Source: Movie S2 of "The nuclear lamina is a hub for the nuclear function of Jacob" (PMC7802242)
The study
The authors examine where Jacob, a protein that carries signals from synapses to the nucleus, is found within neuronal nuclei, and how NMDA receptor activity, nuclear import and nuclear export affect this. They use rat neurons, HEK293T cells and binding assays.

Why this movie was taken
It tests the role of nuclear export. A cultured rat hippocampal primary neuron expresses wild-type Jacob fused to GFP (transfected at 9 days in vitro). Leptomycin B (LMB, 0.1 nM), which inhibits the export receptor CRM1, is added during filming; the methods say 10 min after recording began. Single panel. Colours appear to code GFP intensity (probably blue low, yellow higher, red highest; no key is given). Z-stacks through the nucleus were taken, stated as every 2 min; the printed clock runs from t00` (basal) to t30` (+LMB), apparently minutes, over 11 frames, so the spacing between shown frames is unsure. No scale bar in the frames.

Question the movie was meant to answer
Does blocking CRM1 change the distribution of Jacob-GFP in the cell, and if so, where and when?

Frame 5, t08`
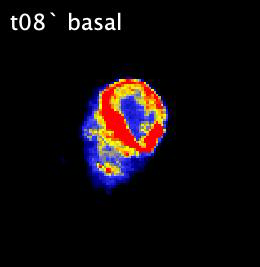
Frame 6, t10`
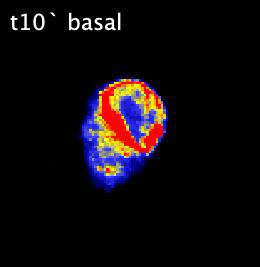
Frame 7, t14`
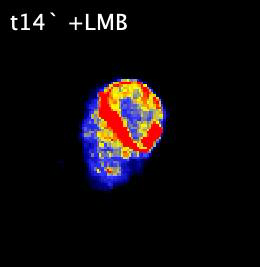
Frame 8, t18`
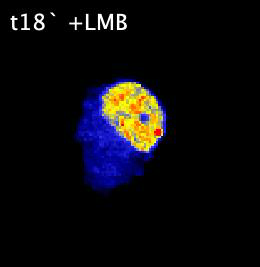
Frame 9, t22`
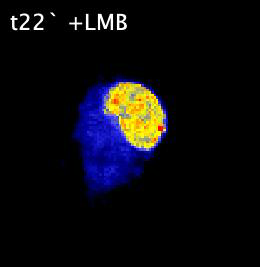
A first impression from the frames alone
Jacob switches compartments almost in one step, then stops changing. Seen: at t14` the nucleus still has its basal layout with a modest interior rise. At t18` the ring and cytoplasmic patches are gone and the nucleoplasm is filled, and the pattern then stays nearly flat to t30`. Inference: simple export block with continued import would give a gradual curve that slows as the cytoplasm empties. Most of the change here falls within one shown interval of four minutes, at a dose of only 0.1 nM. That suggests a threshold event, such as co-ordinated release of a held pool, or else a technical step such as an optical or display change. The near-absence of intermediate states is the most unexplained feature of the movie.

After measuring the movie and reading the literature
Abrupt Jacob shift, one cell, cause untested
In the one neuron filmed, the tagged protein Jacob goes from a bright band around the nucleus to an even spread inside it, mostly within one four-minute gap after an export blocker is added, but with no control, clipped brightness and lost signal the film cannot show what caused the jump.

What is missing comes first. This is one neuron and one transition, with no vehicle addition, lamin marker, raw stack or second cell. The movie cannot by itself show that leptomycin B caused the jump, or how.

Jacob carries signals from synapses to the nucleus. Here Jacob-GFP starts as a thick bright band around a dim nuclear interior, with bright cytoplasmic patches, and ends as an even nuclear fill over a dim, smooth cytoplasm. The jump is in the pixels: correlation inside the nucleus is about 0.9 until t14, then 0.13 to t18. The interior, which is not clipped, is flat for 10 min, shows 17-28% of its rise at t14 and all of it by t18, in 12 of 12 masks.

This does not require a threshold. A simple exponential from drug addition fails, but one that starts about 3.5 min later, with a time constant under about 2 min, fits. The band is saturated, so its decline could have begun unseen, and the authors recorded every 2 min but show every 4 here.

Two parts of the description fail. The basal cell was already losing bright band area and cytoplasmic patches. And the pattern does not freeze: from t18 to t30 the nuclear-to-cytoplasmic display ratio falls from 2.7 to 2.0, in 12 of 12 segmentations, and the outline spreads by 8%.

Several measurements go against my own reading of a plain lagged redistribution (50%). At least a quarter of the displayed signal disappears at the step, nuclear signal shows no net gain, and the later reversal is opposite to continuing export block. The stated dose, 0.1 nM, is below what one paper calls the lowest efficient mammalian dose. The starting band is much thicker than the thin endogenous rim in Figs 1a and 2e, and 44% of its persistently saturated pixels lie outside the later nucleus, so it is not clean lamina-bound protein.

A focus or handling contribution stays open (22%): the edge test was inconclusive. So does a CRM1-independent event that frees membrane-bound Jacob (22%), since Jacob without its myristate anchor is exclusively nuclear. Co-ordinated release from the lamina is least supported (6%).

Fig. 3i prints the same frames and the paper reports rim loss with nuclear retention. Only the timing details are unreported. Decisive check: raw 2-min stacks summed through z, in several cells, with vehicle and a lamin marker.

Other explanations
1. Focus, plane or handling change, alone or added (22%). For: displayed signal lost, drift direction in the right and top edges reverses after t18, left edge becomes broader at t18 (2.8->5.0 px). Against: right-edge steepness unchanged (3.3->4.0, basal range 2.9-5.6), outline overlap 0.938 at the jump versus 0.946 before and 0.938 after, centroid step 1.4 versus 1.5 px. Test inconclusive, because the fall in cytoplasm level alone would broaden the left edge; without the stack it cannot be excluded. A pure gain or display change is excluded: interior rises 132->180 while cytoplasm falls 111->61.
2. CRM1-independent cell event (Ca2+, NMDA receptor activation, early injury) freeing membrane-bound Jacob (22%). For: cytoplasmic patches vanish in the same gap as the band, cytoplasmic texture CV 0.57->0.43, outline spreads 8%, nuclear enrichment then relaxes. Jacob without myristate is exclusively nuclear (PMC2253627); calpain removal of the myristoylated end is described as releasing it from the plasma membrane (PMC8662305). Against: no Ca2+, viability or vehicle data, and the nucleus stays enriched. Untested.
3. Co-ordinated threshold release of lamina-bound Jacob by CRM1 block (6%). For: late, fast interior rise. Against: lagged exponential also fits, cytoplasm changes in the same gap, 44% of persistently saturated pixels lie outside the later nuclear footprint, no rim-to-centre gradient.

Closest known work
PMC7802242 (source, opened): same cell and same redistribution; left as new is only the timing (partial rise at t14, lag, later reversal), n = 1.
PMC2253627 (opened): WT-Jacob-GFP time-lapse in hippocampal neurons, nuclear rise after glutamate, no significant change without it; myristoylation mutant exclusively nuclear. No LMB in passages read.
PMC8662305 (opened, review): myristate and calpain release, CRM1-dependent residence; no switch-like release in passages read.
PMC3559332 (opened): EGFP-NES2 enters neuronal nuclei, 20 nM LMB for 3 h, endpoint only.
PMC6451007 (opened): GFP-tubulin, 10 nM LMB; checks nM the lowest efficient mammalian dose.
PMC5443517 (opened): stress loosens Oct-1 from lamin B1 (stable fraction 92% to 76%); different protein and trigger.

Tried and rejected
Frozen or duplicated codec blocks: none in 10 of 10 frame pairs. Pure display rescale: rejected, compartments move in opposite directions. Drift as cause of the t14 rise: persists unregistered (76->96); a 4-px diagonal shift raises t10 to 101 in 1 of 4 directions (79-85 in the others), so a large misregistration could mimic it, but the measured t10-t14 edge shift is about 1 px and centroid step 1.5 px. Unlagged exponential: rejected, assuming a near-linear display scale; lagged exponential: not rejected. Rim-to-centre wave: not seen. Edge-sharpness test for focus: inconclusive, and it went against my earlier statement that the border stays sharp, which is withdrawn. One script failed on an empty mask and was rewritten. Movie S1 as control: unsuitable. Eight literature searches found no abrupt LMB response of Jacob.

